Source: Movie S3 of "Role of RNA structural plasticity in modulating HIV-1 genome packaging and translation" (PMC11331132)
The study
HIV-1 makes RNAs that start with one (1G) or three (3G) guanosines. The authors alter the start site and the 5' leader and compare RNA structure, packaging and translation. For translation, two full-length reporter proviruses, one encoding Gag-CFP and one Gag-YFP, are put into the same cells.

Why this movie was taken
It is a control pairing. Human HEK 293T cells were cotransfected with NL43-1G-CFP and NL43-1G-YFP, so both viruses carry the same 1G leader. Panels, left to right as labelled: mCherry (red; made by both viruses from the nef locus, a fluid-phase marker for cell tracking), YFP (yellow; Gag-mVenus) and CFP (blue; Gag-mCerulean). Wide-field imaging, 20x objective, every 30 min for 48 h, beginning about 4 h after transfection; 7 time points per second. The CFP channel was corrected for detection sensitivity using factors from control samples like this one. The frames shown have no clock or scale bar; the first has labels only.

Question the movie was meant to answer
How do the YFP and CFP signals compare, over time and between cells, when both reporters carry the same leader?

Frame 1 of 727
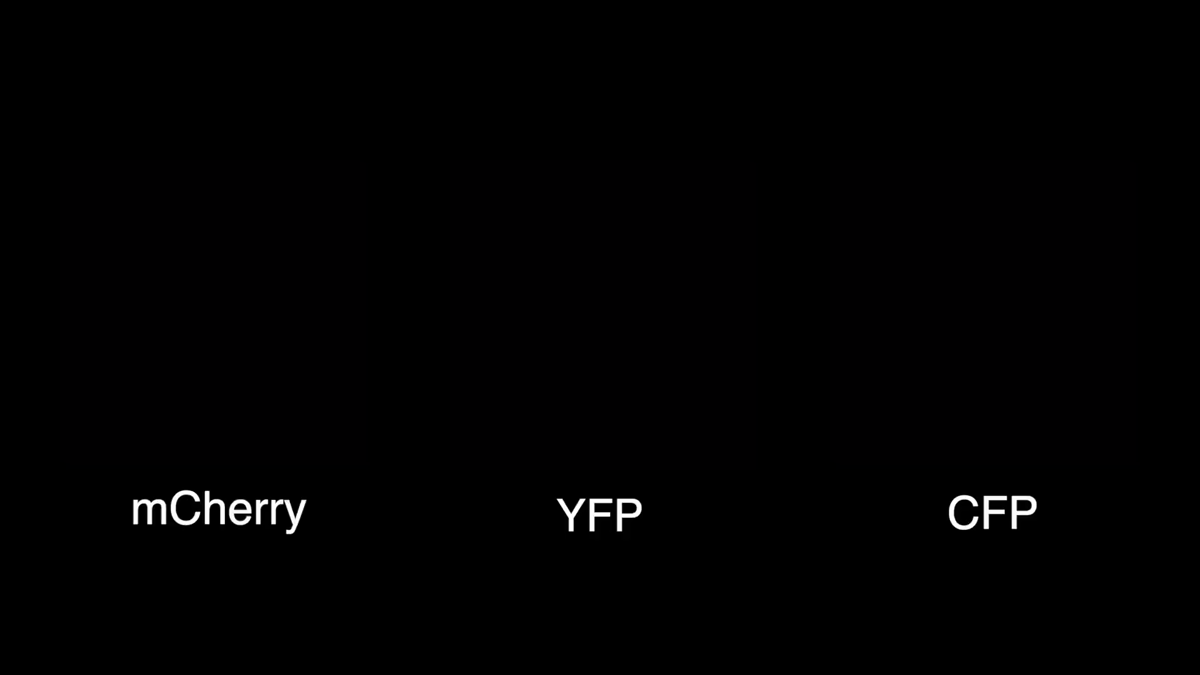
HEK 293T cells in this experiment have received two full-length HIV-1 proviruses that share a 1G leader and differ in the fluorophore fused to Gag. In HIV-1 generally, host RNA polymerase II transcribes the provirus and Tat amplifies that output. Fully spliced RNAs leave the nucleus first and encode Tat, Rev and Nef. Once Rev accumulates, it exports the unspliced RNA, which is either translated into Gag or packaged as genome. mCherry, made from the nef locus, should therefore report early, Rev-independent expression, while Gag-mVenus and Gag-mCerulean report the late phase and should eventually gather at the plasma membrane.

Other work indicates that the 1G leader folds to hide its cap and favour packaging, whereas 3G leaders leave the cap more available for translation (PMC11998490). Here both RNAs compete for the same ribosomes on equal terms, so YFP and CFP should rise together. Cell-to-cell differences in their ratio would probably reflect unequal plasmid uptake, and a common offset would point to fluorophore maturation or detection.

No cell shows any reporter yet. This is probably the first time point rather than a title card, because 97 half-hourly images at the stated playback rate fill the whole file. About 4 h after transfection, any viral expression is therefore below what the display can show, which does not prove that the proviruses are silent.

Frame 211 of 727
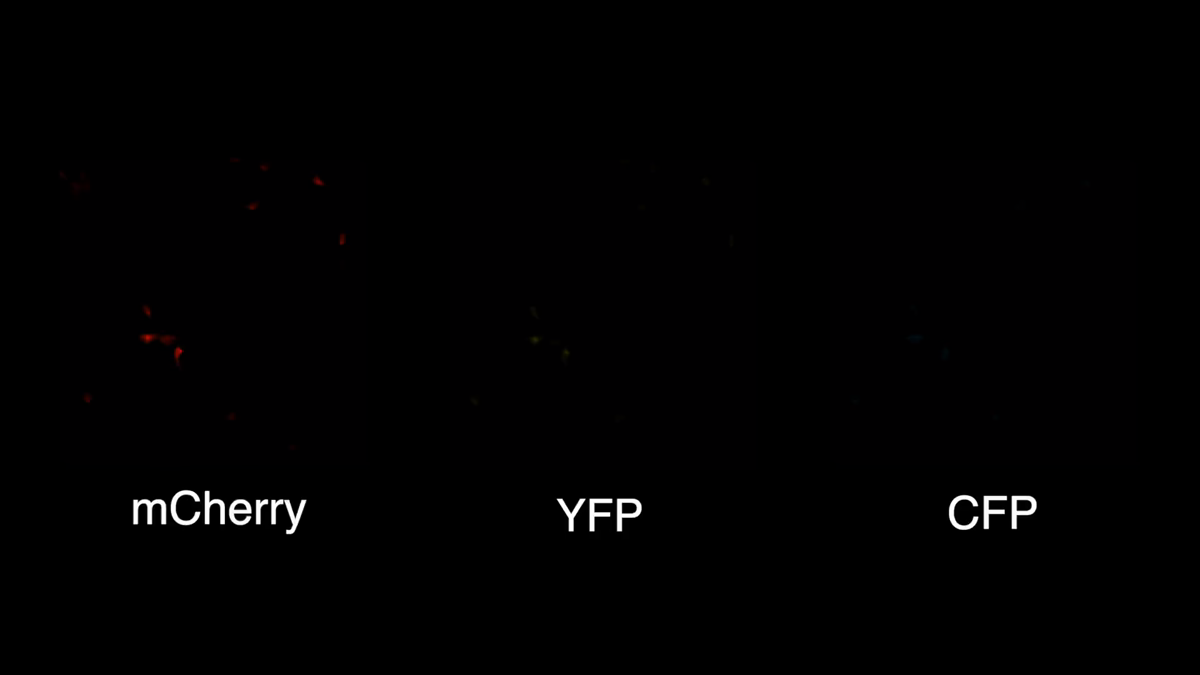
A minority of the HEK 293T cells have now switched on the proviruses. mCherry first became visible about 14.5 h after transfection in one cell of the small cluster, and about a dozen cells now show it, so Pol II transcription, splicing and translation of the nef-locus product are under way, probably with Tat amplifying output. Their unequal brightness probably reflects differences in plasmid dose and in when each cell began expressing.

Gag follows closely behind. In individual cells Gag-mVenus becomes visible about 0.5 to 2 h after mCherry, and Gag-mCerulean usually within another hour. This order fits Rev having to accumulate before unspliced RNA is exported, but mCherry is also several times brighter on the display, so part of the delay is a detection limit.

Gag is clear only in the two brightest cells of the cluster, yet most of the other mCherry cells already carry faint Gag-mVenus, and over half also faint Gag-mCerulean. Late expression has therefore begun in most producers, and both reporters mark the same cells, as cotransfection predicts. Gag-mVenus looks stronger in all of them; with identical leaders, fluorophore brightness, maturation or detection is a likelier cause than translation. Membrane assembly cannot be resolved.

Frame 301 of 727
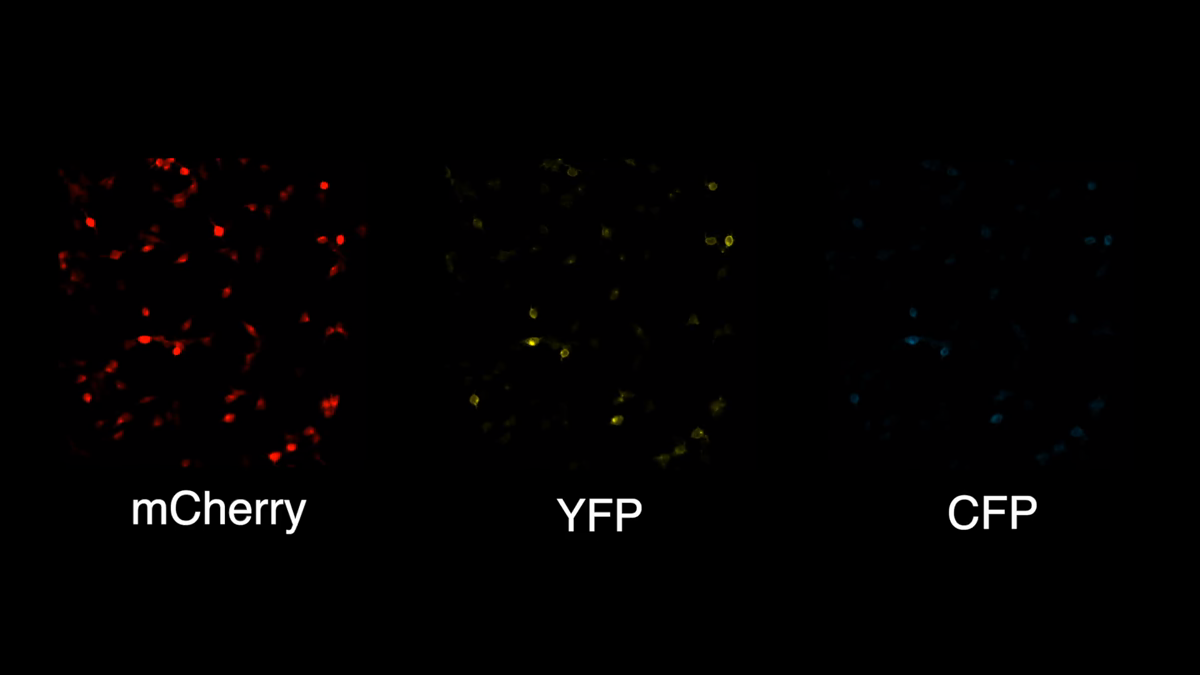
The HEK 293T cells are switching on the proviruses asynchronously: the early expressers brighten while dozens of new cells gain mCherry. The newcomers probably received less plasmid or crossed the Tat feedback threshold later.

Gag output now follows more convincingly. Cells expressing since the previous frame, such as those in the small cluster, now carry strong Gag-mVenus and clear Gag-mCerulean, while some later cells with equally bright mCherry still have weak Gag. Time since onset therefore seems to matter as well as total expression, as expected if Rev must accumulate first, although detection sensitivity could contribute.

Both Gags appear largely in the same cells and rise together, as matched leaders predict. mCerulean stays dimmer throughout, which suggests a common optical offset.

Gag-mVenus forms rings in several cells where mCherry fills the body, so Gag is excluded from the nucleus; cytosolic and plasma-membrane pools remain indistinguishable. One cluster cell retracts its tail and rounds up, possibly from mitosis or viral cytotoxicity.

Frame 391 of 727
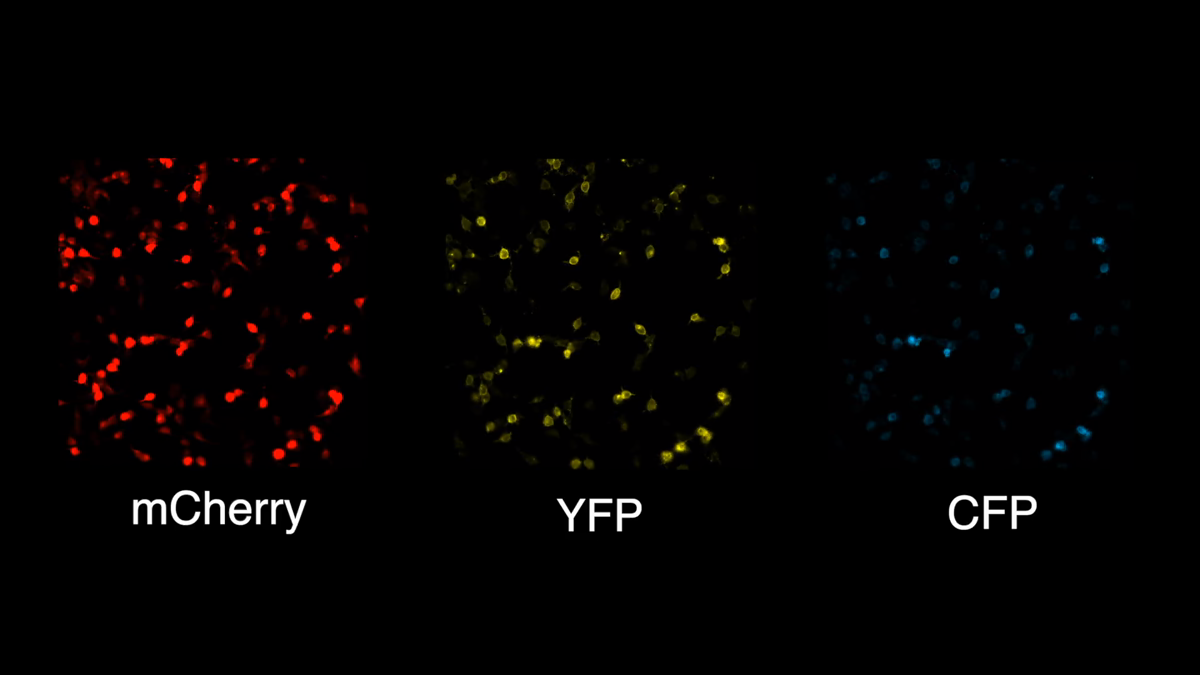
The culture has moved from selective to widespread late expression over roughly 6 h. Many cells that had mCherry with little Gag now carry Gag-mVenus and Gag-mCerulean, so weak Gag in those cells was mostly a matter of time. This fits progressive Rev-dependent export, although slow accumulation past the detection limit would look similar. New mCherry cells keep appearing, and many established ones now look saturated, so mCherry no longer ranks their expression.

The first producers die in this interval, from about 25 h after transfection, and the reporters leave in sequence. A strong Gag producer in the lower field loses essentially all mCherry within one 30 min interval but keeps about 70% of its Gag-mVenus, which then fades as a blurred body over the next hours. The small cell above the cluster does the same with about half of its Gag-mVenus left. The cell that withdrew its process and rounded up is reduced to specks in mCherry while a shrinking Gag shell remains. Soluble mCherry probably leaks through a ruptured membrane, whereas membrane-bound or multimerised Gag stays with the corpse. Gag-mCerulean drops more at that moment than Gag-mVenus, for an unknown, probably optical, reason. By contrast, one of a bright pair near the upper right vanishes in every channel at once, more like detachment. Viral cytotoxicity is likely, but transfection stress or phototoxicity remains possible.

Both Gags still climb together in shared cells, with mCerulean at about half of mVenus, which supports matched output from the identical leaders.

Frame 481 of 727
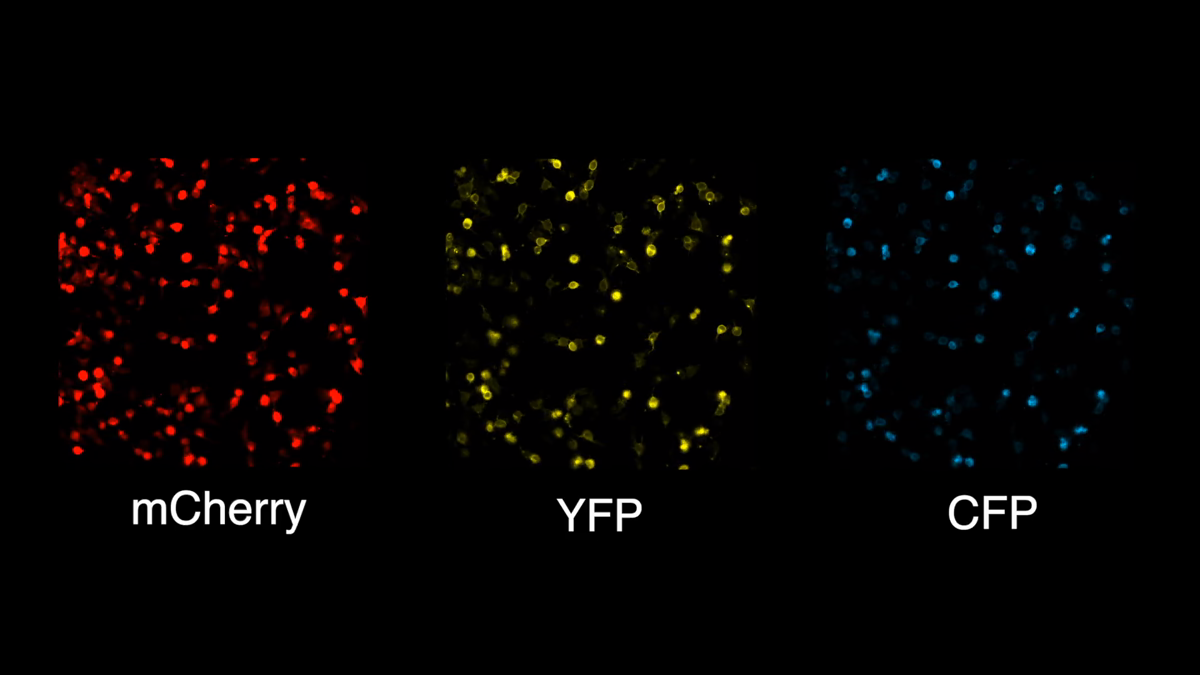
The HEK 293T culture is now turning over: late expression keeps spreading while many of the first strong producers die. In the central chain, the bright left-hand producer loses its mCherry within 30 min, while its Gag-mVenus and Gag-mCerulean persist as blurred, drifting bodies for hours. The chain cell that had been the first to express is lost from all three channels about 33 h after transfection, some 18 h after it switched on. The teardrop cell above the chain rounds up, then loses all mCherry in the same half hour and keeps only a weak Gag remnant. One of the lower row of strong producers disappears from all channels at once.

An mCherry cell beside the left end of the chain rounds up and stays spherical for about 3 h without dividing, then loses its mCherry within 30 min and leaves a fading Gag body. That outcome points to rounding that ends in death. It could be cytotoxic or follow mitotic arrest: in HeLa cells Vpr alone can cause prolonged mitotic rounding, with some cells dying in that state (PMC3899331), but these reporters may not retain Vpr.

Several Gag bodies across the field now carry little or no mCherry. Gag signal alone therefore no longer proves a living producer, and their fading need not mean reduced translation.

The brightest Gag-mCerulean cells are mostly the brightest Gag-mVenus cells, including newly strong ones. The paired output therefore persists despite turnover, as expected for matched 1G leaders.

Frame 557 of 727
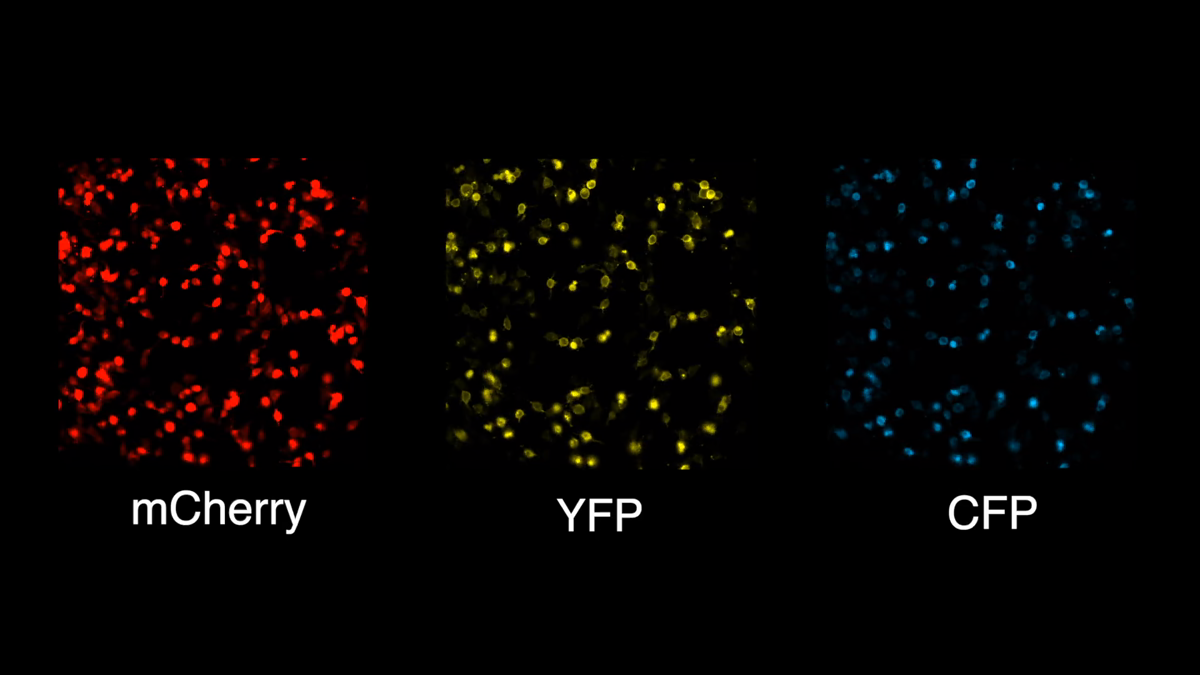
The HEK 293T culture keeps replacing its producers over these roughly 5 h, and recruitment appears to outpace loss. Dim cells keep gaining mCherry, including an elongated one below the central chain, and more cells show moderate Gag-mVenus and Gag-mCerulean. Late Tat/Rev-driven expression, perhaps from lower plasmid doses, probably underlies this.

Loss is abrupt but not always simultaneous. The strong Gag producer above the chain loses most mCherry within 30 min, while a blurred body with about 40% of its Gag-mVenus lasts roughly another hour. A round mCherry cell farther up blurs about an hour after that, keeps around half of both Gags for some 1.5 h, then leaves every channel together. The first resembles membrane rupture with retained Gag; the second fits lifting off and floating away. In the lower field, several producers are blurred in both Gag channels but keep mCherry, consistent with rounding and lifting.

By contrast, the chain cells keep their positions and go on accumulating Gag. In the brightest of them Gag-mVenus rises by about 60% and Gag-mCerulean doubles, so synthesis still exceeds budding, turnover and photobleaching, and strong expression is not promptly lethal.

Gag-mVenus and Gag-mCerulean still arise and persist in the same cells, as expected from identical leaders, though their proportions differ modestly from cell to cell.

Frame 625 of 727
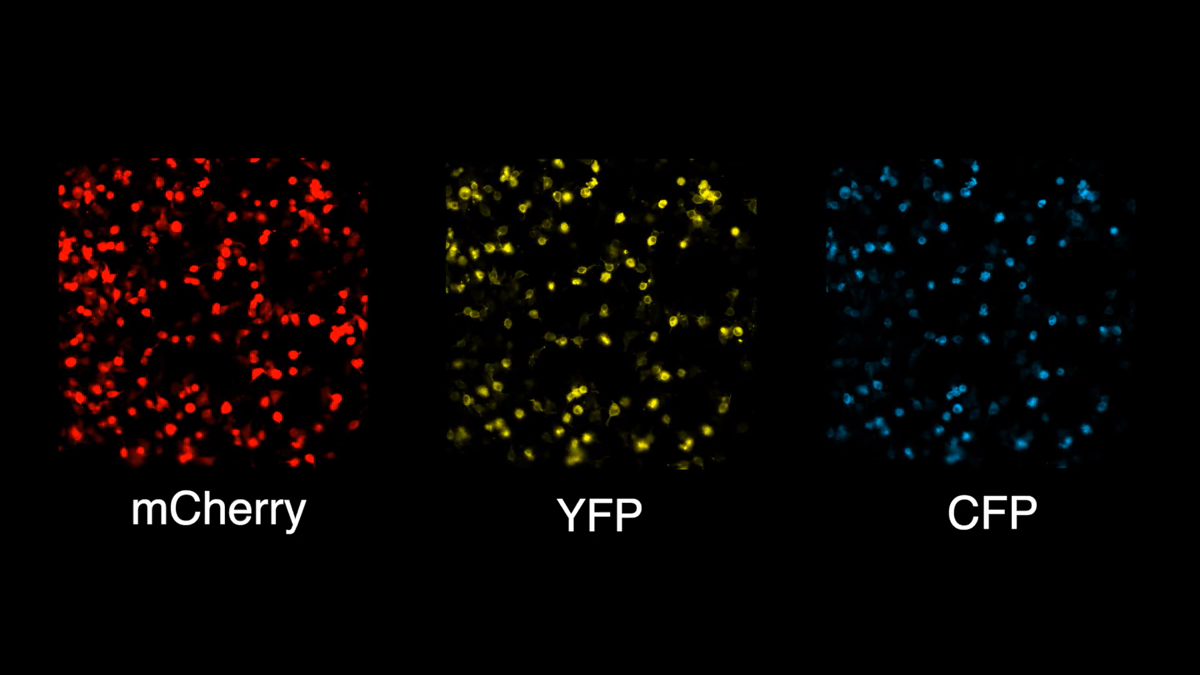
The HEK 293T culture stays in mixed recruitment and loss over roughly 4.5 h, with late expression still building. The cluster near the upper right accumulates Gag-mVenus and Gag-mCerulean together until its cells nearly merge in signal. The elongated latecomer below the central chain brightens in mCherry, resolves into two bodies, either by division or because an overlapping neighbour switched on, and gains faint amounts of both Gags side by side.

The central chain loses its brightest producer. That cell still held the chain's strongest mCherry, Gag-mVenus and Gag-mCerulean early in the interval, then shifted slightly, dimmed and left all three channels within about an hour, which fits detachment or fast lysis.

Death also shows an intermediate stage. A small producer in the upper-left region breaks into mCherry specks within about the last hour, resembling apoptotic fragmentation. It had no visible Gag, so a heavy Gag load is not required for loss. A large spherical cell in the lower left widens by about 70% in area over 3 h, then narrows and drifts toward the edge while keeping its mCherry. It is therefore swelling or lifting, without a visible rupture.

The other chain cells persist with both Gags, although the rightmost has dimmed slightly in mCherry. Paired reporter behaviour thus still fits matched 1G leaders, despite uneven survival.

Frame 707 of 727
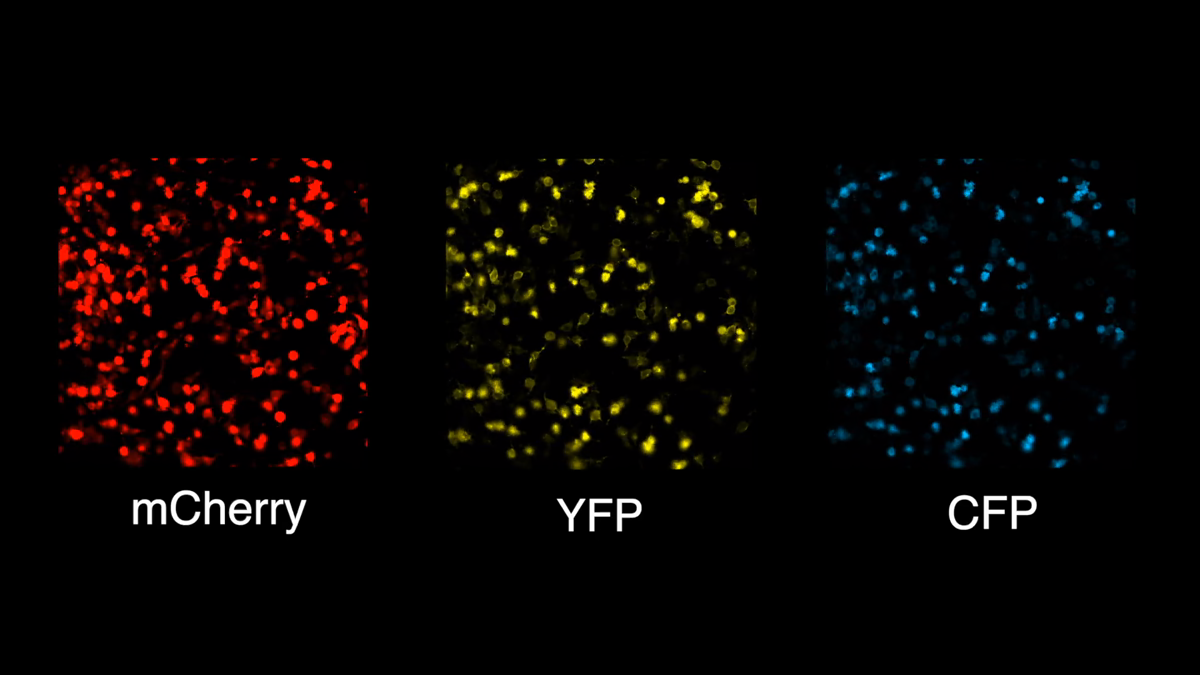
The HEK 293T culture is still recruiting producers, but losses again reach its long-lived expressers. The second cell of the central chain, a producer for many hours, blurs and loses nearly half of its mCherry signal within 30 min, about 1.5 to 2 h before the end of the interval. Its two Gags fade in parallel and a dim blurred body is left, as expected for a cell that lifts or ruptures. The third chain cell survives: small mCherry specks appear beside it, but its mCherry and both Gags stay constant, so the specks are blebs or debris rather than its death. In the upper-left region, a large spherical producer loses mCherry and both Gags together within one interval, more like detachment. The trigger, whether viral proteins, transfection stress or light, remains unknown.

Meanwhile, dim neighbours brighten below the pair above the chain, and slender spindle-shaped cells slowly gain mCherry, so some spread, attached cells still join late.

The chain also shows how far matched leaders allow reporters to differ. Its first and third cells reach similar Gag-mVenus by the end, yet Gag-mCerulean is about equal to Gag-mVenus in the first and about two thirds of it in the third, and each keeps its own ratio for hours. Unequal uptake of the two plasmids is the probable cause. On the left, more cells carry moderate Gag-mVenus with weaker Gag-mCerulean, and in the lower field both Gags look blurred together, probably from rounding or focus change.

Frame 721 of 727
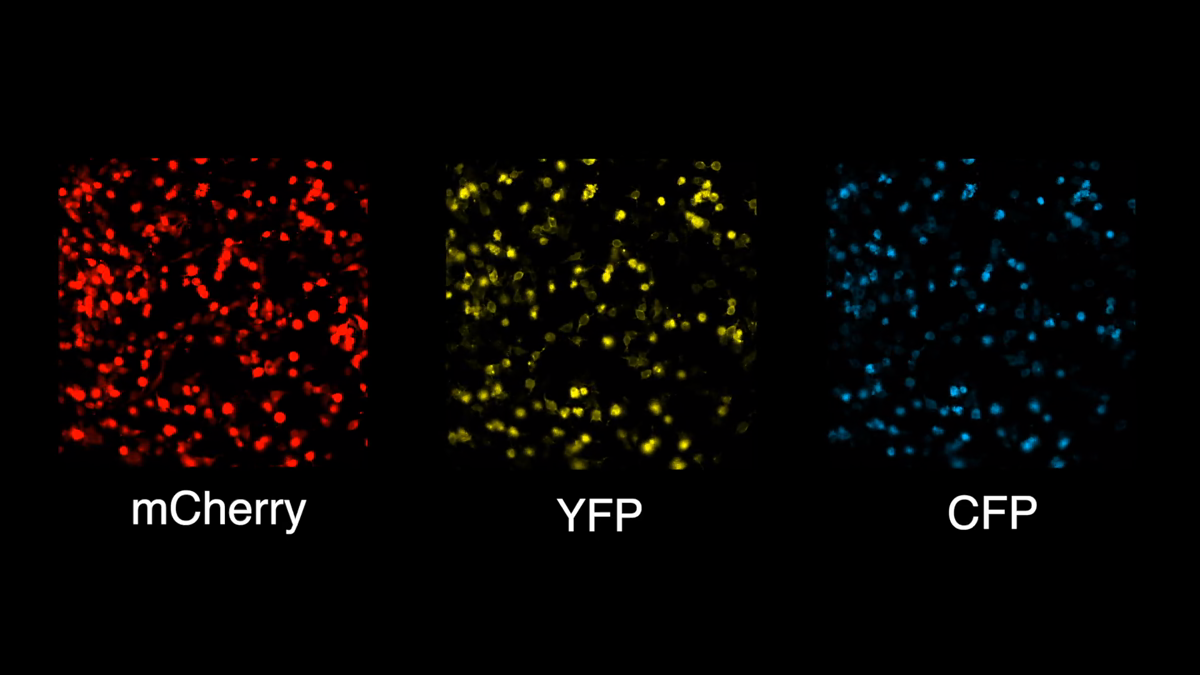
The HEK 293T culture shows no new phase over roughly the last hour: most producers hold their mCherry and both Gags while a few are lost within one or two imaging intervals. In the upper field, one blurred producer loses mCherry and both Gags within a single interval while the elongated cell beside it rounds up. In the central chain, the blurred Gag body left by the second cell finally disappears. Both fit detachment or drifting away.

Rounded bodies shift by a noticeable part of their width in this hour while spread cells stay fixed, so the rounded producers are only loosely attached. This explains much of the change at the left edge: the broad cell there is two overlapping cells that separate again, and the bright mCherry body beside it shrinks while the Gag at that spot is unchanged, so its death is not established. The mCherry specks below the upper cluster are lingering fragments of an earlier loss, and the small chain cell beside other specks keeps its mCherry and Gag.

Gag-mVenus and Gag-mCerulean still rank cells almost identically (rank correlation about 0.97), including the bright pair in the lower field. Gag-mCerulean is typically about 0.6 to 0.8 of Gag-mVenus, and only about one cell in ten reverses that order. The pairing expected from identical 1G leaders therefore survives turnover, with a shared offset that needs calibration before outputs can be called equal.

